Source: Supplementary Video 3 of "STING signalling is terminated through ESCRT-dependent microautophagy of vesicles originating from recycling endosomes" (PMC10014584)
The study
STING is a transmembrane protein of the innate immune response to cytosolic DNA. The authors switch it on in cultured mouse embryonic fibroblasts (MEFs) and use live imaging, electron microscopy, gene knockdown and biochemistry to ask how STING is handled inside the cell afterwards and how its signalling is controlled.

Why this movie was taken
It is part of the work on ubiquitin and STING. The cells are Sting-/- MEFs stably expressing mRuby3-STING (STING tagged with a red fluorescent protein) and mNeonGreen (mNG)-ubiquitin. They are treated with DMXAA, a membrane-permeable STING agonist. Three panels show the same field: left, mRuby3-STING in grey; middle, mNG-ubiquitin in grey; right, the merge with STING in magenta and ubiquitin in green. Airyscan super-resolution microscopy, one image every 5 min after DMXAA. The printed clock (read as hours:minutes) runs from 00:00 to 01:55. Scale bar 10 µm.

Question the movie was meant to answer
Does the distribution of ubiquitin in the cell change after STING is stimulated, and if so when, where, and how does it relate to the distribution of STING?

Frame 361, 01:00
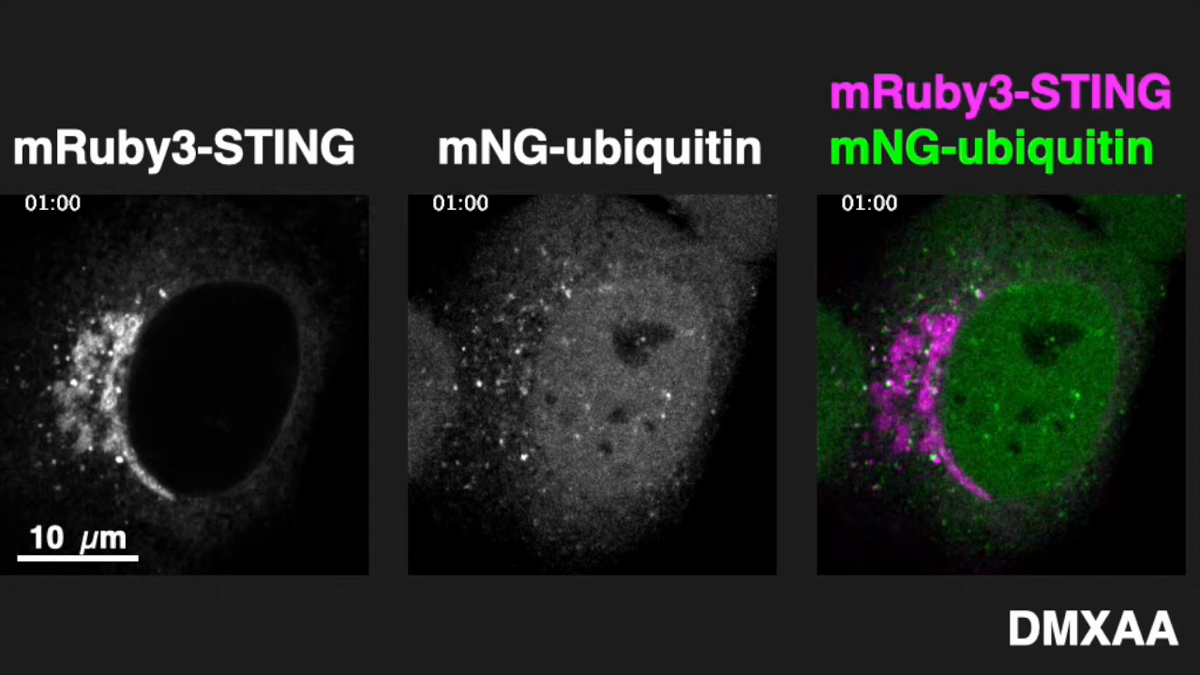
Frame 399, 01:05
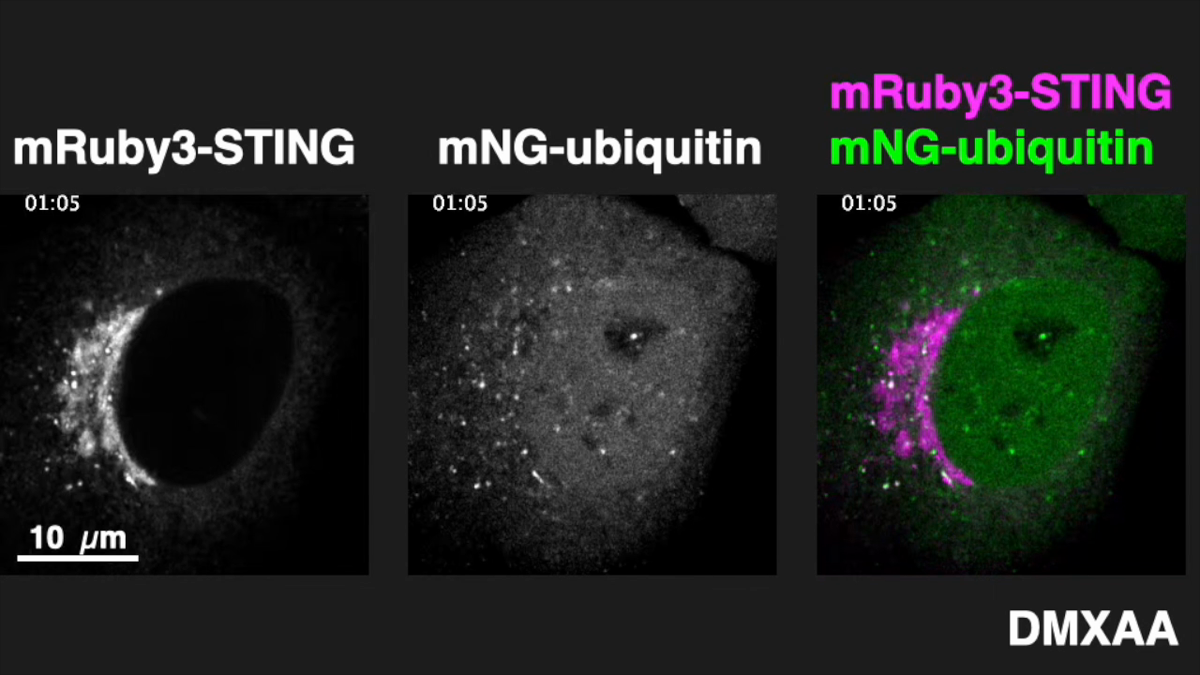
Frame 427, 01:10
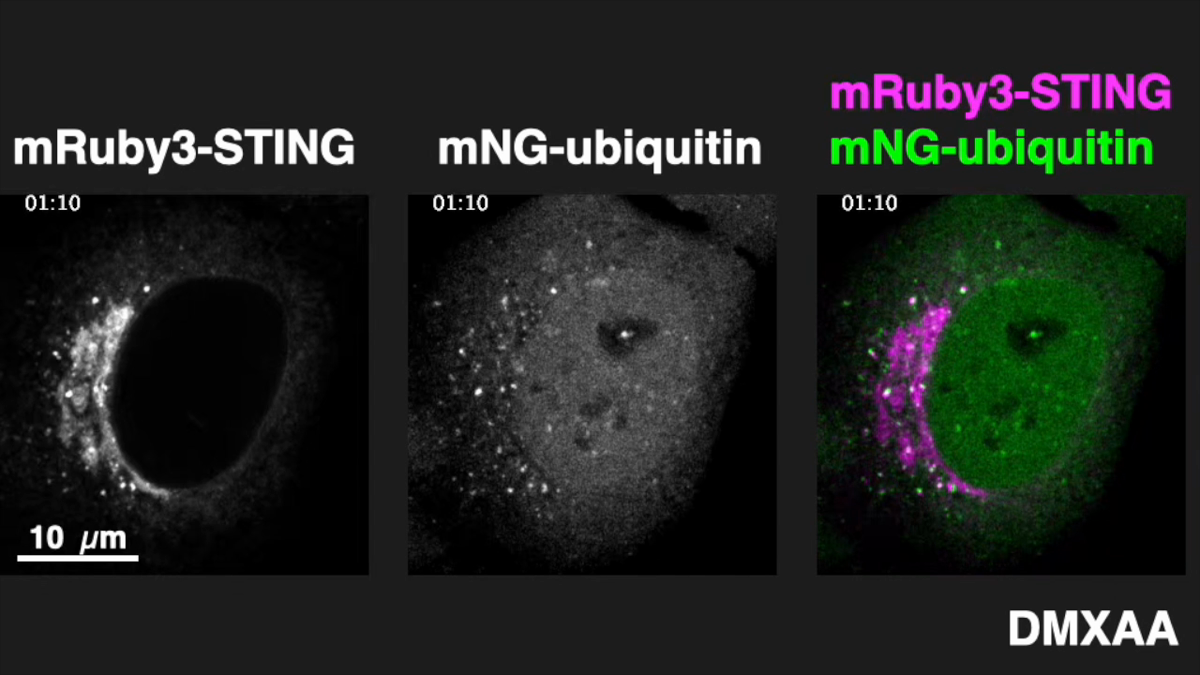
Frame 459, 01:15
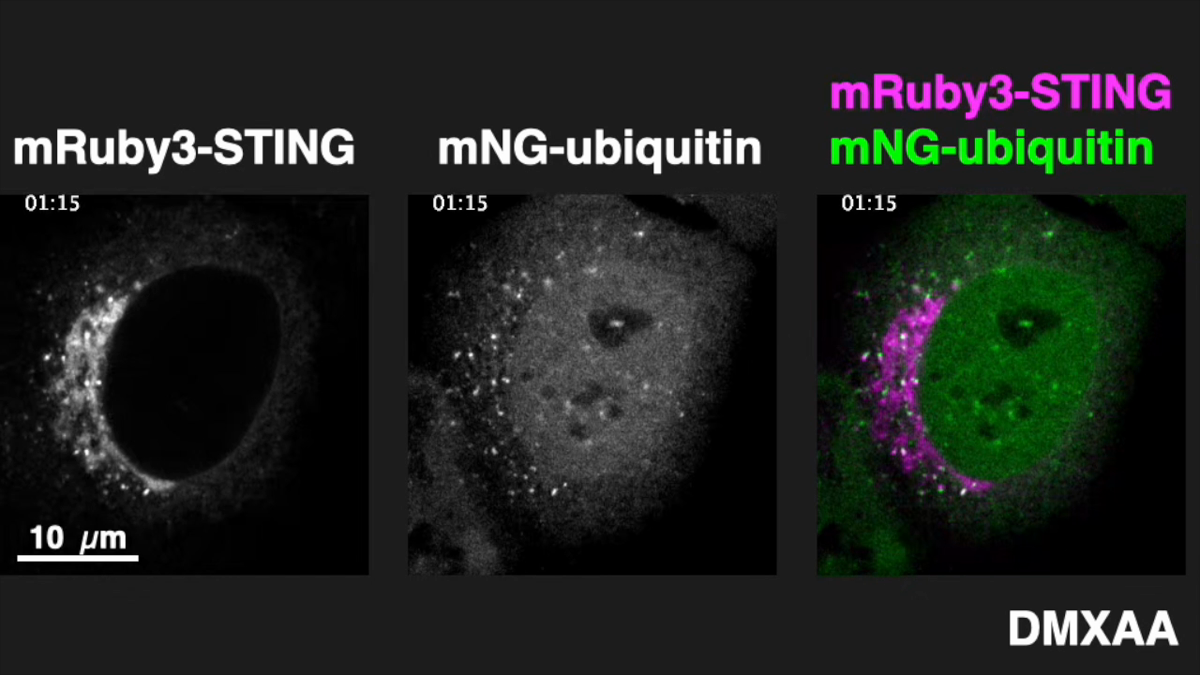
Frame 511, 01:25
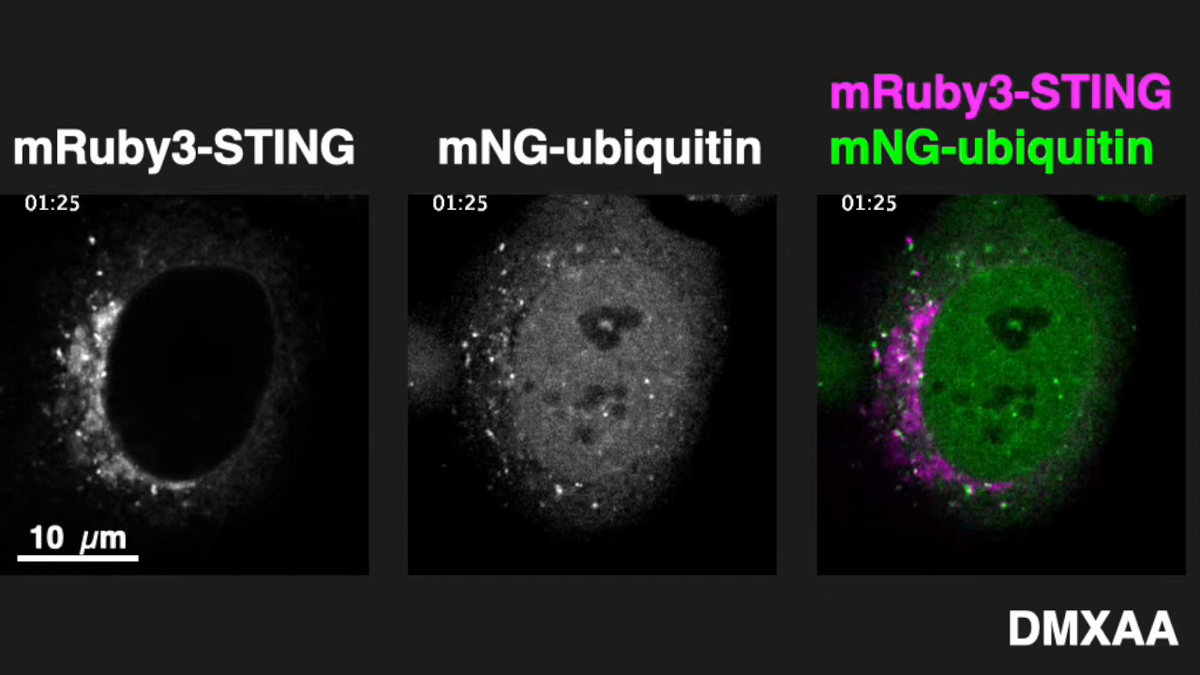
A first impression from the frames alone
A ubiquitin focus without STING forms inside the nucleolus, then becomes several spots. In the frames, the large nucleolus excludes mNG-ubiquitin at rest. Only faint specks lie in it by about 01:00, a bright focus is present by 01:05, it is largest and brightest around 01:20-01:35, and by 01:40 it is several spots that are still present but weaker at 01:55. STING is absent throughout. The focus dims and recovers around 01:25, probably from a focal change, but it recurs over about 50 min, so one chance optical section does not explain it. Other work describes ubiquitin-rich nucleolar aggresomes under protein stress. Inference: STING activation, phototoxicity or tagged-ubiquitin overexpression could each provoke a nucleolar protein-quality response. Its onset falls within about 20 min of the cytoplasmic ubiquitin gathering, so both could reflect one change in ubiquitin supply, or simply coincide.

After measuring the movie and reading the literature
Ubiquitin spots grow inside one nucleolus
In one nucleolus of one filmed mouse cell given a STING-activating drug, fluorescent ubiquitin gathers about an hour later into a STING-free spot that becomes several spots; it looks like a known kind of nucleolar body, but neither its identity nor its trigger was tested.

The tests that would give this event a cause do not exist in the material: no vehicle, STING-null or unilluminated cell, no z-stack, no nucleolar marker. The only comparison available leans against a general effect: none of about four fixed cells printed at 120 minutes of DMXAA shows a clear ubiquitin focus in a dark nucleolus, though the images are small.

What is seen comes from one nucleolus in one cell. At the start it is a dark hole in the diffuse tagged ubiquitin, at about a third of the nucleoplasm. A faint speck appears near its centre by 45-50 minutes. From 65 minutes a focus is usually two to three times as bright as the nucleoplasm; it outshines the brightest nucleoplasmic control region at 9 of 11 time points, failing at 85 and 115 minutes. It covers about 2 µm2 at 100 minutes, by then as two or three spots, and fades by 115. STING is absent there. Small nucleoli in the same cell show no clear central focus by eye.

Focus is the main worry and is not fully removed. The small nucleoli grow in the image as the focus appears, and over the whole movie the two rise together (rho 0.73). At similar values of that plane proxy, however, the focus is absent at two time points, 50 and 55 minutes, intermediate at one and bright at five. Drift alone is therefore unlikely, at about 15%, and may explain the dip at 85 minutes. Few pixels saturate; display scaling was assumed constant.

The likeliest identity, at about 65%, is a member of the known family of intranucleolar bodies and nucleolar aggresomes, which form in nucleolar cavities, often contain conjugated ubiquitin and can follow stress or overexpression. That is inference. Stress, aggregation and conjugation were not tested, and one related study saw no nucleolar ubiquitin with a puromycin analogue alone. Bodies of this kind are also reported in normally growing cells.

A role for STING rests on timing: cytoplasmic ubiquitin puncta rise over the same period. In one cell this is coincidence until controlled. The other two movies lack tagged ubiquitin.

The paper prints this cell, and the spots are visible in Fig. 7b at 95 and 110 minutes, but keyword reading of the text found no mention of nucleoli. What remains new is a single live time course of a known kind of event. Equal-light vehicle and STING-null cells, and unilluminated cells, scored in z-stacks, would decide it.

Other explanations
1. Focal drift or nuclear reshaping reveals a pre-existing body. For: the plane proxy rises with the focus over the whole movie (rho 0.73), and the 85 min dip falls at its maximum. Against: at similar proxy values the focus is absent at 50-55 min (2 time points) and bright at 5 later ones; it grows from a speck. The proxy is unvalidated. About 15%.
2. PML or other nuclear body over or against the nucleolus. For: a ubiquitin patch abuts the same nucleolus at 15-30 min, 1.8-2.2 times nucleoplasm; nuclear spots elsewhere reach 2.80. Against: the later focus is central and ringed by dark nucleolus. About 12%.
3. Nuclear-envelope fold. For: the TfnR movie has intranuclear STING-positive spots from time 0. Against: this focus has no STING. About 4%.
4. Saturation, compression or display artefact. Against: compact, 11 time points, few saturated pixels, also in the published figure. About 2%; another unknown structure about 2%.
Rivals on cause, within the body explanation: 
5. STING signalling. For: cytoplasmic puncta rise over the same period (8 at 45 min, 11 at 60, 15 at 65). Against: 0 of about 4 fixed cells; one filmed cell; coincidence in time. About 15%.
6. Altered ubiquitin supply, a mechanism that could lie under 5 or under stress. For: title of Latonen 2011, seen only in a reference list. Against: no pool measured; nucleoplasmic signal falls mostly before the focus and may be bleaching. About 10%.

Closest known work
Nearest opened: PMC6497782, a review of intranucleolar bodies, nucleolar aggresomes and A-bodies: same place, ubiquitin content, possible transience, induction by stress or overexpression. Left as new: only one live time course of tagged ubiquitin in a DMXAA-treated MEF nucleolus; no new cause or mechanism. PMC11791210 (opened): nucleolus-related inclusions decorated with ubiquitin; differs in MG132 or heat, RPL11 reporter, H1299 cells, hours. PMC6669919 (opened): defective ribosomal products in nucleoli by 15 min; ubiquitin held at PML bodies under MG132 and not seen in nucleoli with OP-puro alone, which goes against an easy match. PMC5459497 (opened): intranucleolar bodies with SUMO, p53, Mdm2 after DNA damage; cites such bodies in normally growing cells. PMC6881480 (opened): nucleolar foci maturing to amyloid bodies. PMC3232531 (Hutten 2011): could not be opened. Latonen 2011: reference only. PMC11696098 / PMC10592814 (not opened, abstracts): STING-induced ubiquitin chains at Golgi membranes. Two STING-nucleolus searches returned no matching result.

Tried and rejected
Outline methods slipped off the nucleolus (late frames a check, early frames; a check crashed) and were replaced by a check and the fixed box in a check. STING-dark nuclear area was unreliable at 70 min and from 85 min, when the nucleus merged with dark background. Yen counts did not reproduce Fig. 7c. Neighbouring cells enter too briefly to be controls. Movies 1 and 2 carry TfnR-EGFP or Lamp1-EGFP and cannot test ubiquitin. First version of this report gave the family 75% and STING 25%; both lowered after weighing the fixed cells and the plane correlation.

